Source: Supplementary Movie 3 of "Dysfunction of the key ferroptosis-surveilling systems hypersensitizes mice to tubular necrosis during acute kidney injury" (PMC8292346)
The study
The authors study ferroptosis and necroptosis, two forms of regulated necrosis, in mouse kidney injury, and test a small molecule, Nec-1f, in cells, kidney tubules, kidney injury models and heart transplantation.

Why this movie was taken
It is the control recording for the heart transplant experiment; the recipient received no Nec-1f. A heart from a wild-type C57BL/6 mouse was transplanted into the neck of a LysM-GFP recipient and imaged in the living animal by two-photon microscopy after reperfusion. Green: GFP-expressing cells of the recipient, which the authors track as neutrophils. Red: injected non-targeted quantum dots, marking the inside of coronary vessels. Single panel, a rendered volume of 21 planes 2.5 µm apart; field about 220 x 240 µm. The printed clock runs from 0 to about 31 min 44 s, about 12 s per frame. Scale bar 30 µm. The time since reperfusion at the first frame is not given.

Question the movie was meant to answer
How do the recipient's neutrophils behave, inside and outside the vessels, in an untreated heart graft?

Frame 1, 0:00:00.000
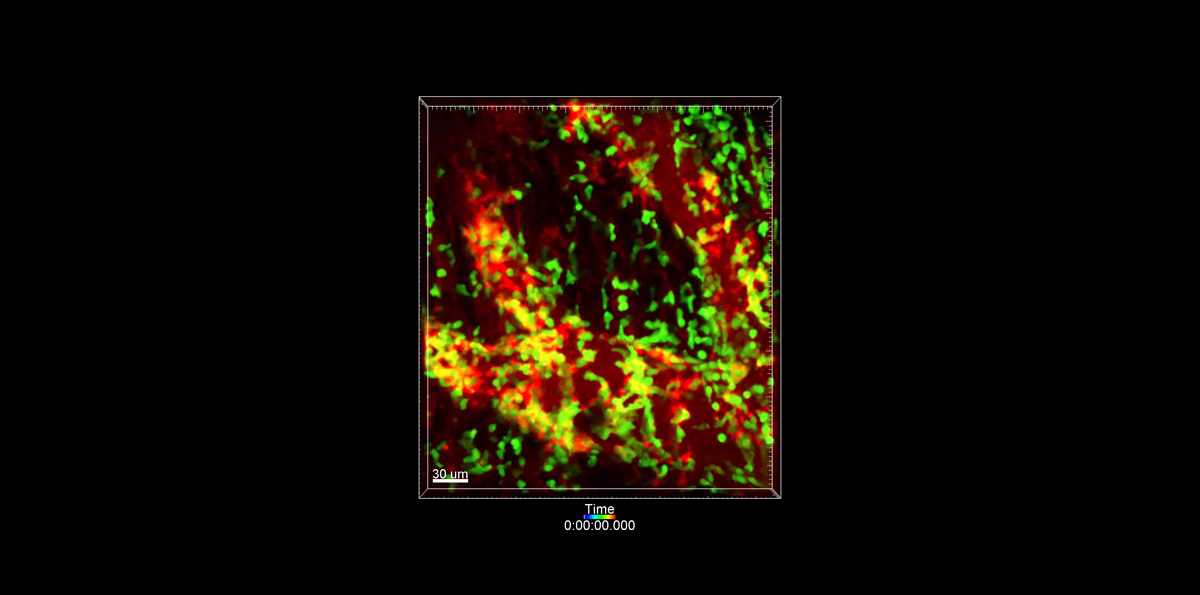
The system is a mouse heart graft refilled with the recipient's blood. The donor carries no GFP, so every LysM-GFP cell has come from the recipient; most are probably neutrophils, although monocytes can also express this reporter. In reperfused tissue generally, dying cells release danger signals that lead resident macrophages and endothelium to make chemokines and adhesion molecules. Neutrophils then slow, adhere, crawl along the endothelium and squeeze into the muscle. This untreated recording shows how that response runs without Nec-1f.

Recruitment is already well advanced. Neutrophils crowd along the brightly quantum-dot-filled coronary branches, packed so densely that single cells are hard to separate, which suggests retention in or on these vessels. Many others lie in the dark muscle between branches, singly or in short rows, and have probably left the blood, though some could sit in poorly filled capillaries. Their rough alignment suggests that they follow the narrow spaces between cardiomyocytes. Round cells sit beside elongated and bent ones, a mix expected of resting or arrested and crawling cells. The broad, faint quantum-dot areas could be large lumens or leaked tracer. Since about 50 µm of depth is collapsed here, signal overlap alone does not prove that a neutrophil is intravascular.

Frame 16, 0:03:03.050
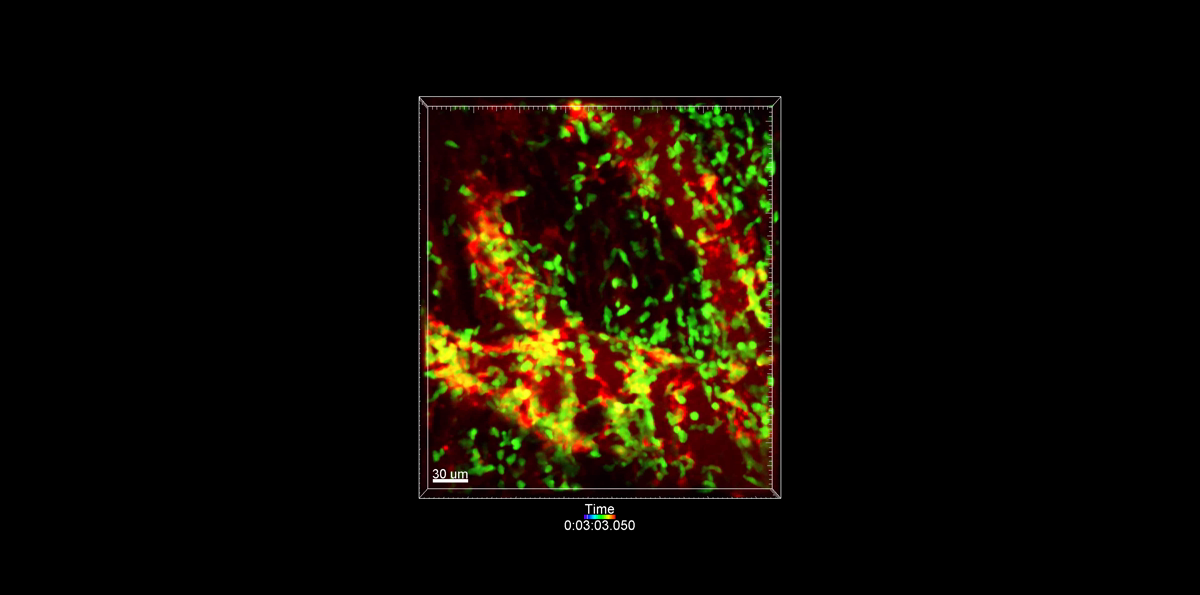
The neutrophils are actively patrolling the graft rather than simply being stuck in it: the crowded coronary branches keep their layout while individual cells change shape and neighbours within a minute or so. In the network of branches, what looked like one bent cell proves to be two neutrophils touching end to end. They part within about 25 s. The upper one joins its neighbours, while the lower one draws back toward the dark profile over about two minutes, uncovering a strand bright with quantum dots between them. By the end the upper cells line up along the top of that strand. This suggests crawling in or along a vessel, although overlap in depth remains possible.

A few other neutrophils appear in the broad, faint tracer areas for a single frame and are gone in the next, far too fast for crawling. They were probably rolling or carried by blood, so these areas are more likely open, perfused lumens than leaked tracer. Cells in the dark muscle bend, shorten and reorient, as expected if actin pushes out the front while myosin retracts the rear, with no clear common direction. Dense vascular clusters persist, so local adhesion and chemokine cues probably hold many cells there. The tracer areas do not visibly spread, giving no evidence of new leakage.

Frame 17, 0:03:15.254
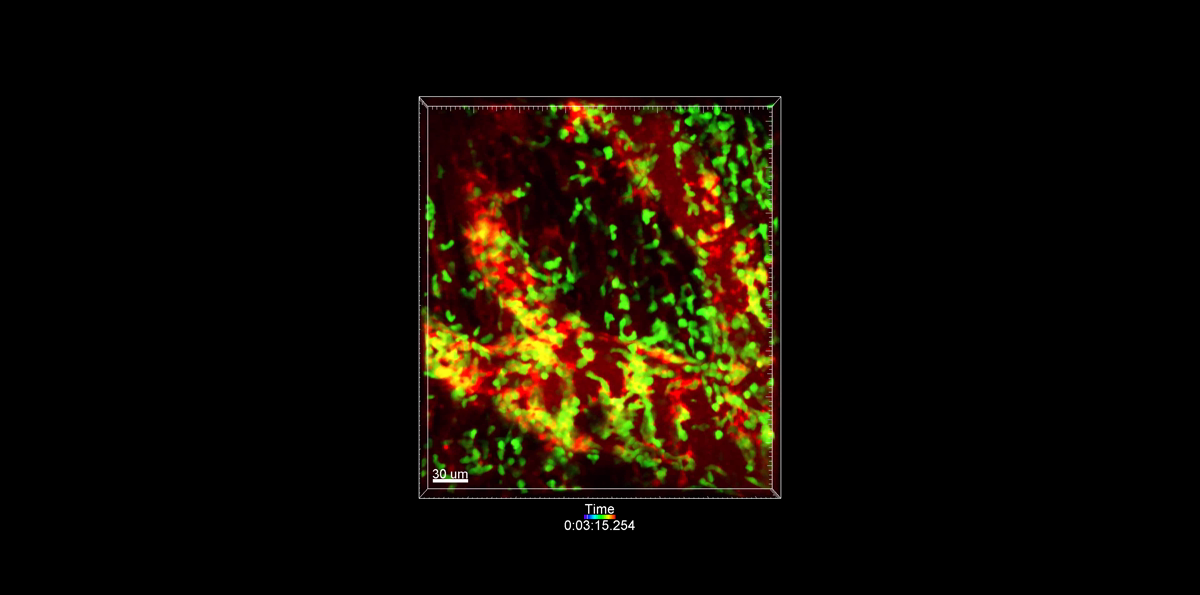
The neutrophils cannot have made this change in 12 s; the sequence itself breaks here, so nothing about their behaviour can be read across it. Cells on the vessels and in the muscle alike jump back close to the positions they held at the start, and the two touching neutrophils again lie across the lower network. The quantum-dot signal, which had dimmed by about 7%, also returns to its opening brightness. The vessels stay exactly in place, so neither capillary flow nor movement of the graft explains the change. Frames have probably been repeated or put out of order while the clock ran on.

What this frame does show is the graft in its early state again: neutrophils crowded on the branched vessel and lining the edge of the large tracer-filled area, with others scattered in the muscle. Faint tracer strands run through that muscle, so some of these cells may lie inside capillaries.

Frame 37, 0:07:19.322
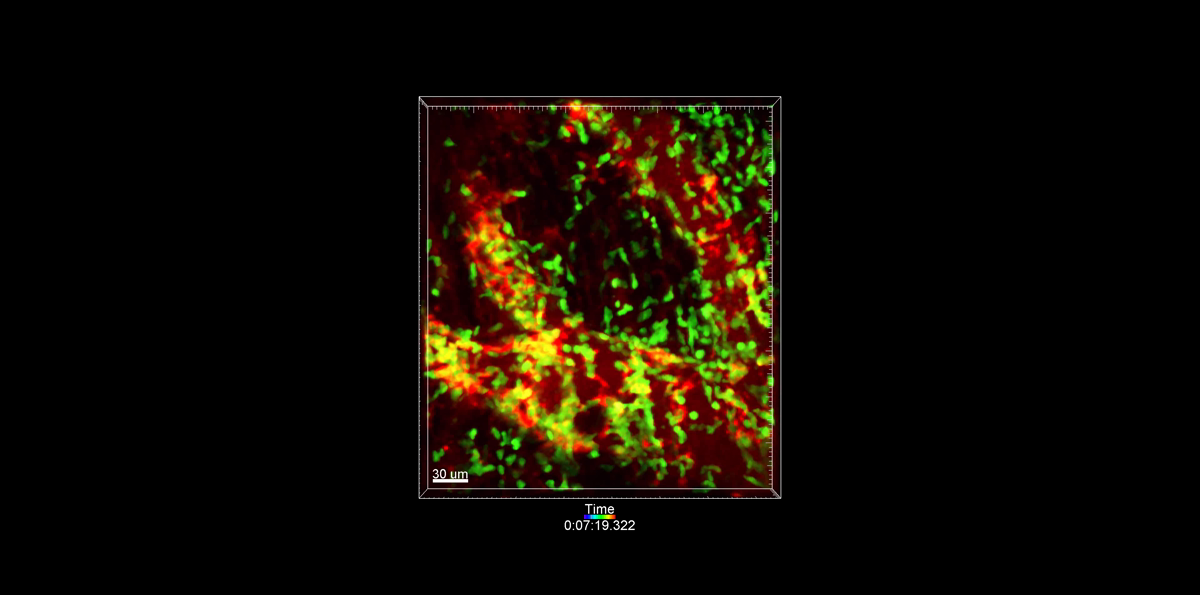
Some neutrophils now move fast along the wall of the right-hand vessel while others crawl or hold. At 3:52 a row of round bodies about 70 µm long lies along its inner edge for one frame only, probably a rolling neutrophil caught repeatedly as the volume was scanned; a similar streak appears at 7:19. Such brief appearances are frequent in the tracer-filled areas and almost absent from the muscle, as expected if these areas are perfused lumens. One elongated neutrophil on the same edge keeps its place throughout, which fits firm adhesion.

From 4:04 to 7:07 the recording repeats its first three minutes frame for frame. The two touching neutrophils parting, and the lower one withdrawing at roughly 10 µm per minute, are therefore the same event shown again, and the abrupt exchange at 3:15 was a break in the sequence. Cells at the upper end of the exposed strand stretch toward it, perhaps to enter next.

The upper-left branch shows more distinct, elongated cells where signal was densely merged, suggesting that some arrested cells have begun to move. Neutrophils also clear from a round dark profile about 25 µm wide, possibly a cardiomyocyte, while its rim stays crowded. Other dense clusters persist, so adhesion still holds many cells, and no extravasation can be confirmed.

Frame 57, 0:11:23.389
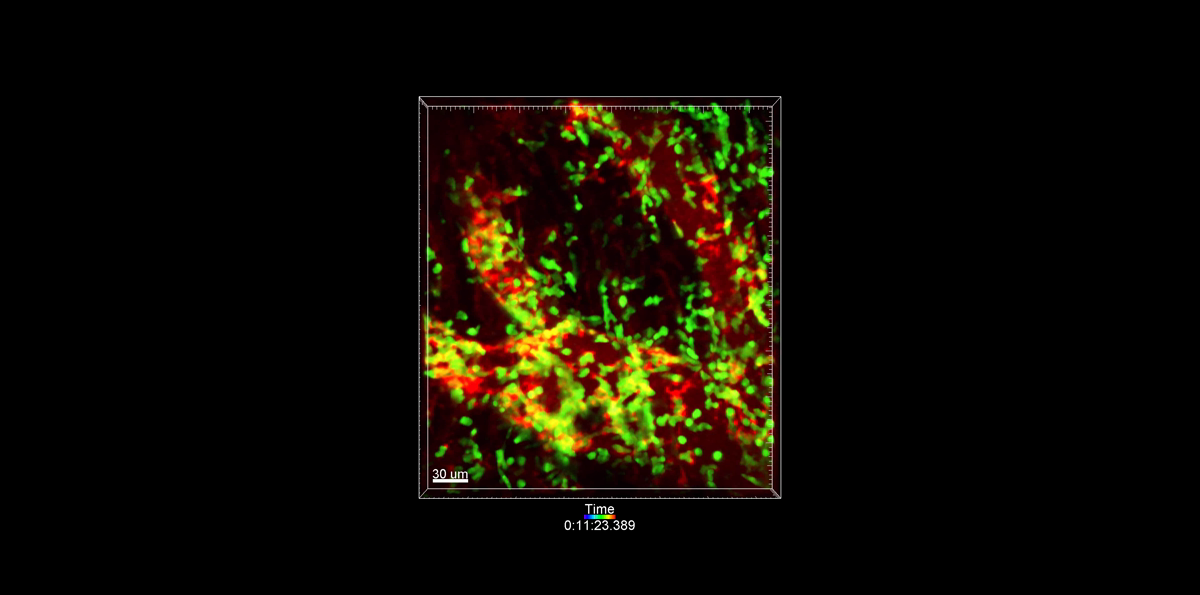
The recruited neutrophils keep moving into the coronary network, and the cells waiting at the top of the thin channel do enter it, as the last note suggested. They line up, stretch along the channel and advance several micrometres per minute over about two minutes. By the end the row has split into separate cells and the tracer-filled channel is partly covered, so it looks like a route that neutrophils can leave and re-enter, not a site of permanent plugging.

Neutrophils also spread over the round dark profile, first sparsely and then from its rim inward, so the clearing noted earlier was temporary. They could be crawling over its surface or lying at another depth; this does not show attack on a cardiomyocyte. The lower network and upper-left branch become more densely occupied, while the central muscle holds about as many cells as before, so the gain is on the vessels and need not have come from that muscle. More round neutrophils now dot the faint tracer area at the lower right, perhaps newly arrested in a large lumen. Adhesion and neutrophil-derived attractants may sustain this crowding.

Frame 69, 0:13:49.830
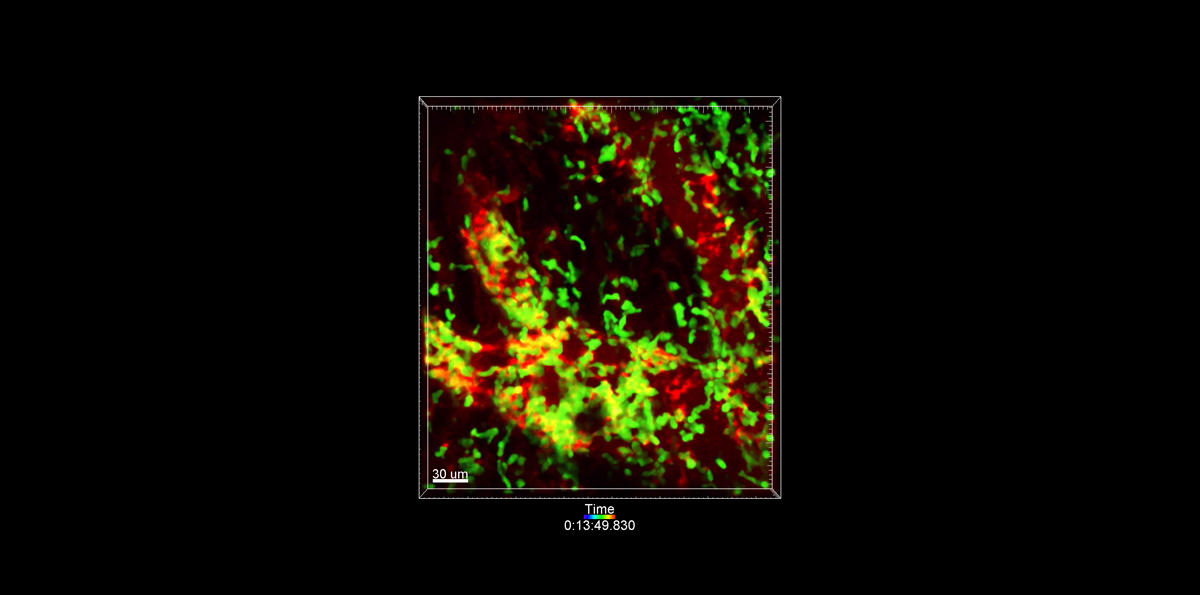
Several neutrophils switch from a rounded, arrested form to a polarised, crawling one. In the muscle just above the lower network, a round cell elongates over about a minute, then moves with its neighbours toward the vessels. There they regroup into bent cells, replacing the long vertical cell or chain that had held its place. Most of the scattered round cells in the faint tracer area at the lower right also go, and a winding string takes shape nearby. Their arrest was therefore probably brief, a pause before crawling or release.

Traffic stays uneven. The upper tip of the upper-left branch loses neutrophils but keeps tracer, while the lower network packs more tightly, perhaps as early arrivals attract others with leukotriene B4. A small tracer-filled branch beside it remains nearly cell-free, so adhesion cues probably differ locally. The round dark profile is clear again inside a crowded rim, so the inward spread noted earlier did not continue. Whether any cell crossed a vessel wall remains unresolved.

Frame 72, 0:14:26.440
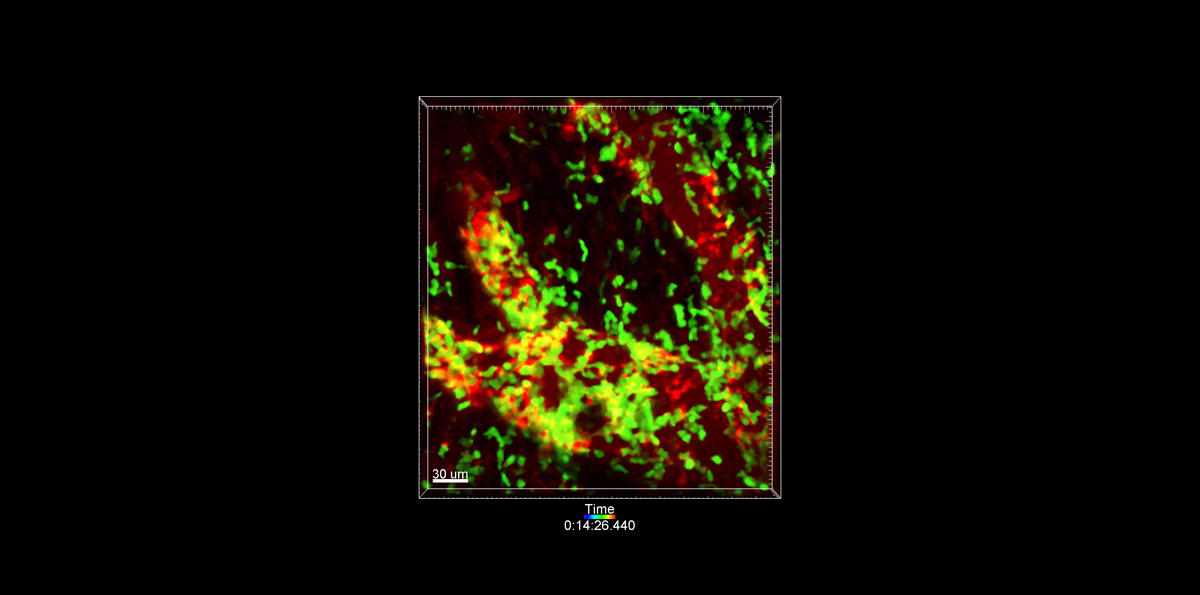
Neutrophils continue to move one at a time through narrow routes while the crowded vessels act as a stable adhesive bed. In the central muscle, a curved neutrophil advances about 8–10 µm in 37 s and turns from an arched to a nearly vertical path, shifting steadily throughout. That is near 15 µm per minute, and the gradual turn fits crawling guided by a tissue gap or capillary rather than drift of the whole graft.

Apparent chains prove loose. Beside the upper-left branch, two bodies joined by a thin neck become separate, and the winding string in the lower-right tracer area breaks up soon after forming. These are probably cells following or touching one another briefly rather than a stable file. In the lower network, a neutrophil stretches along the slender tracer-lined bridge between two cell-free profiles, suggesting confined migration.

The dense clusters and round dark profile otherwise hold, so there is no new evidence of mass recruitment or vessel-wall crossing.

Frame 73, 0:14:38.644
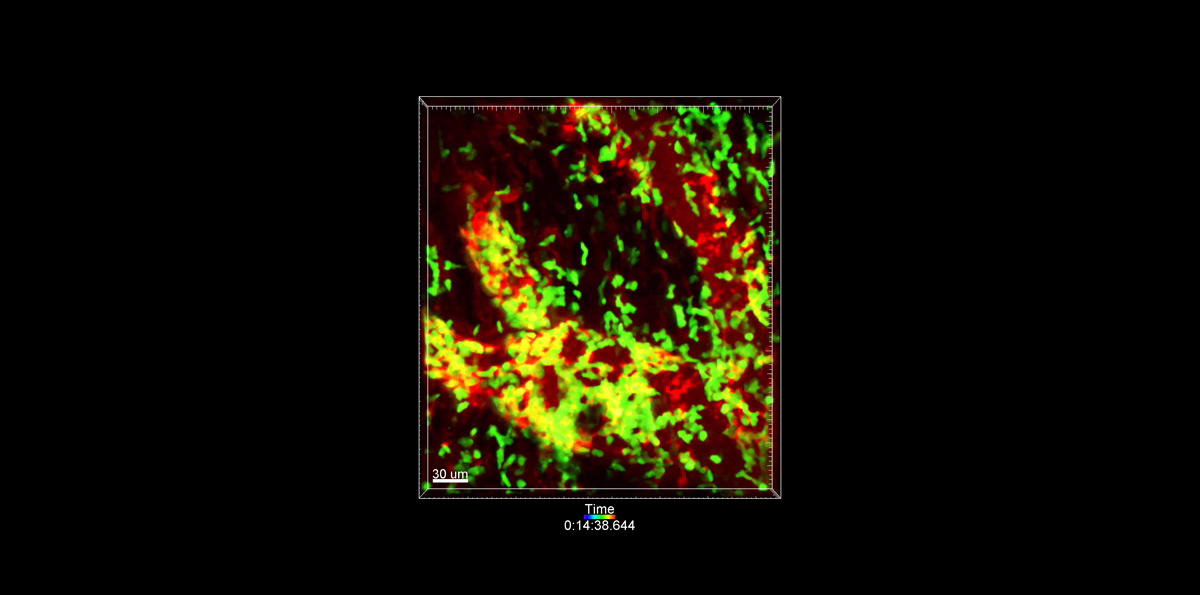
The neutrophils largely hold their places over these 12 s, as expected of adherent or slowly crawling cells that would cover only about 2–3 µm. The cluster in the lower network, the round dark profile and the single cells in the lower-right tracer area stay put. The curved neutrophil in the central muscle advances by about 3 µm, keeping its pace of roughly 14 µm per minute, so its crawling continues.

GFP and quantum-dot signals brighten together by about a fifth across the whole graft, while cells and vessels keep their positions. A change in illumination or detection explains this; the fuller-looking clusters and the few elongated cells that appear in the upper muscle are not recruitment, and the brighter tracer is not leakage.

Fine tracer-filled strands, probably capillaries, now show more clearly between the muscle fibres. Several elongated neutrophils lie roughly parallel to them, which keeps open the possibility that some “muscle” cells are still intravascular. Just above the lower network, a bent neutrophil signal resolves into two bodies, either neighbours separating or a second cell becoming visible.

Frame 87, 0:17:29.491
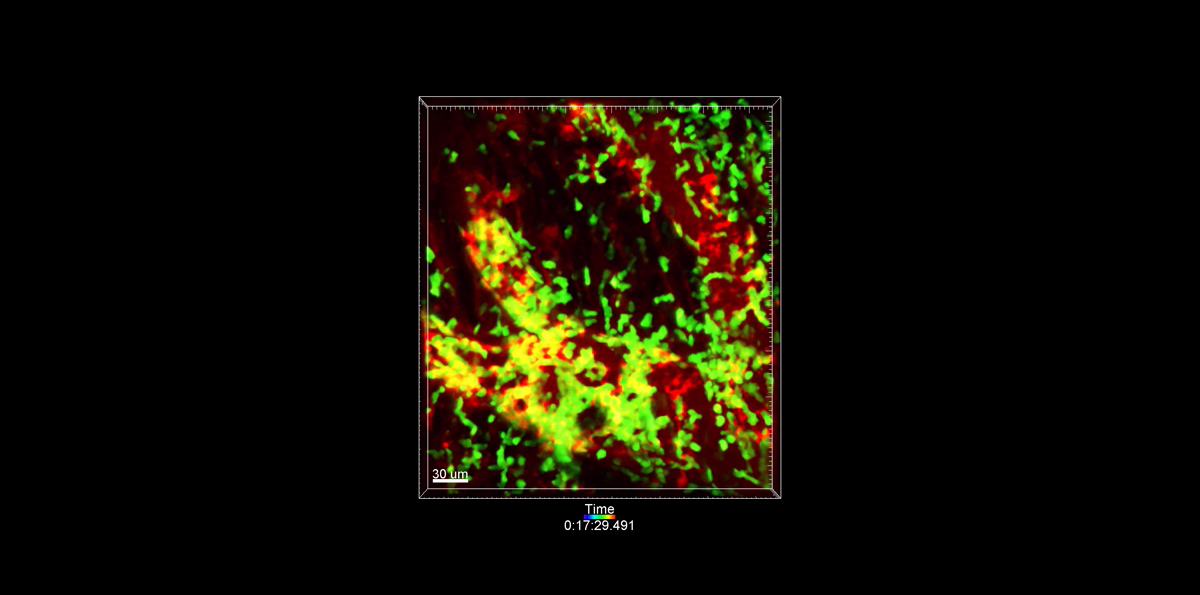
The neutrophils keep remodelling the lower network from within, some leaving crowded ground while others settle in gaps. Beside the vertical cell-free gap, the dense border pulls back and opens a tracer-lined strip. Meanwhile one and then two round cells appear inside the neighbouring cell-free profile without a visible approach, then join a clump, so they may have climbed from another depth. Others form a tighter ring around the small profile below.

In the central muscle, neutrophils line up over about two minutes into a thin file nearly 50 µm long, running parallel to the faint tracer strands. This favours a shared capillary or tissue gap. It lasts at least a minute, so the chains are not always as fleeting as I suggested.

Neutrophils also cover the exposed tip of the upper-left branch again, so its clearing was temporary. The main clusters persist, probably because adhesion retains cells while individuals exchange; no vessel-wall crossing can be identified.

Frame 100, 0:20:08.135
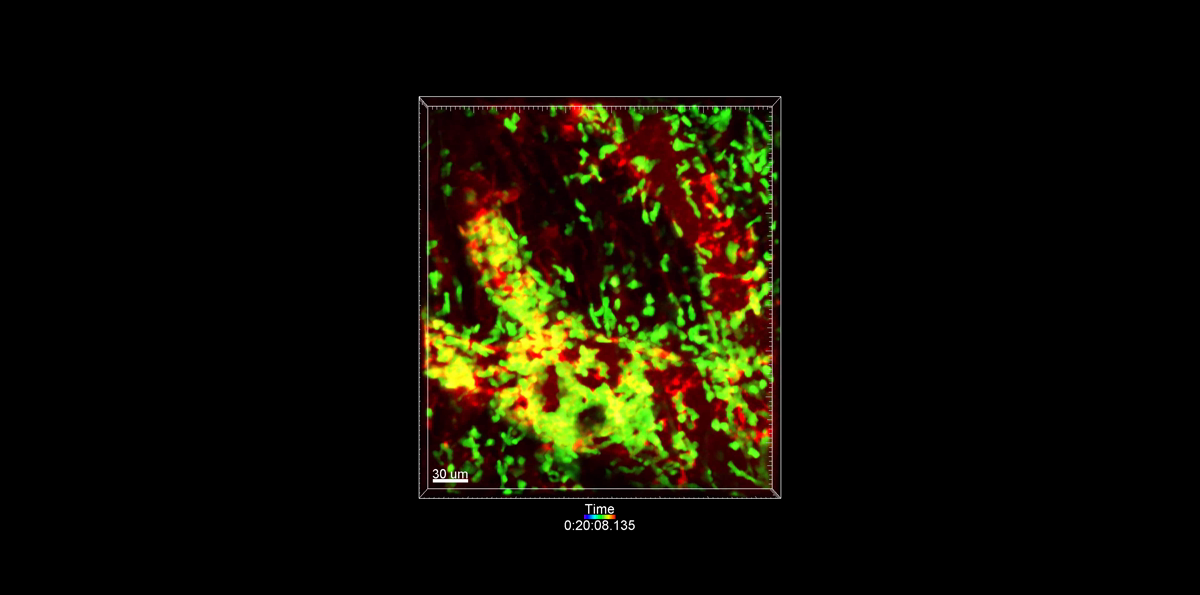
Neutrophils in the central muscle are now travelling along the fibre direction and collecting at the edge of the lower network. One elongated cell descends steadily for about 30 µm in 2.6 minutes, roughly 12 µm per minute, which fits crawling. It ends beside the base of the earlier file, whose upper part has thinned, and the cells there form a forked group. Their route parallels the tracer strands, so they may be draining from capillaries into a larger vessel, or crawling through tissue toward attractants from the cluster.

Inside the network, the ring around the small cell-free profile opens within about a minute and its cells draw into a clump above, exposing tracer. Contacts there are therefore easily reversed. On the right-hand branch, a bent neutrophil leaves a straight tracer-filled channel uncovered, again arguing against permanent plugging. Meanwhile the upper-left branch fills further and the main clusters persist, so adhesion still outweighs release. No vessel-wall crossing can be identified.

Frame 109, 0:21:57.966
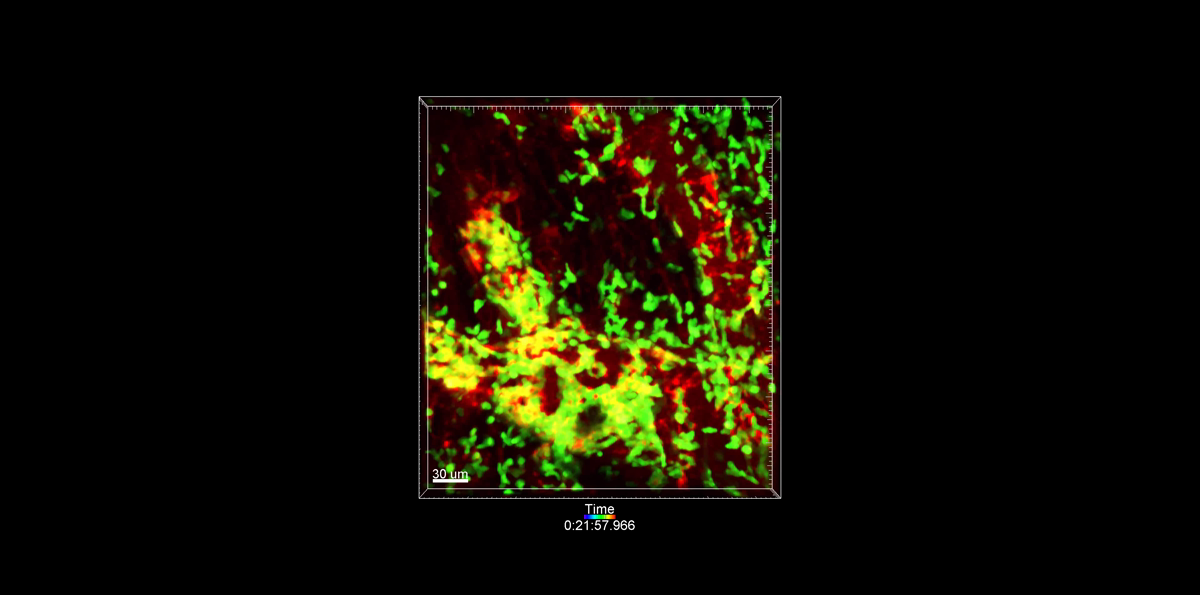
The neutrophils reuse the same narrow route through the central muscle. The forked group left by the earlier file first compacts against the edge of the lower network, then more cells gather above it, and within about a minute a knobbly chain some 55 µm long stands in the same place. Its return along the tracer strands favours a fixed path, a capillary or a gap between muscle fibres, over chance contacts. Cells following one another's attractants could add to this, but the chain alone cannot show signalling.

In the lower network, the clump extends downward and closes into a small ring around a tracer-lined core, so the opening I described was only temporary. A short neutrophil now lies over the straight channel on the right-hand branch, partly covering it again. Along the upper-left branch, cells thin from one flank and expose tracer, so its filling has not continued. The densest clusters and the round dark profile persist: adhesion probably holds the crowd while its edges exchange cells. Wall crossing remains unresolved.

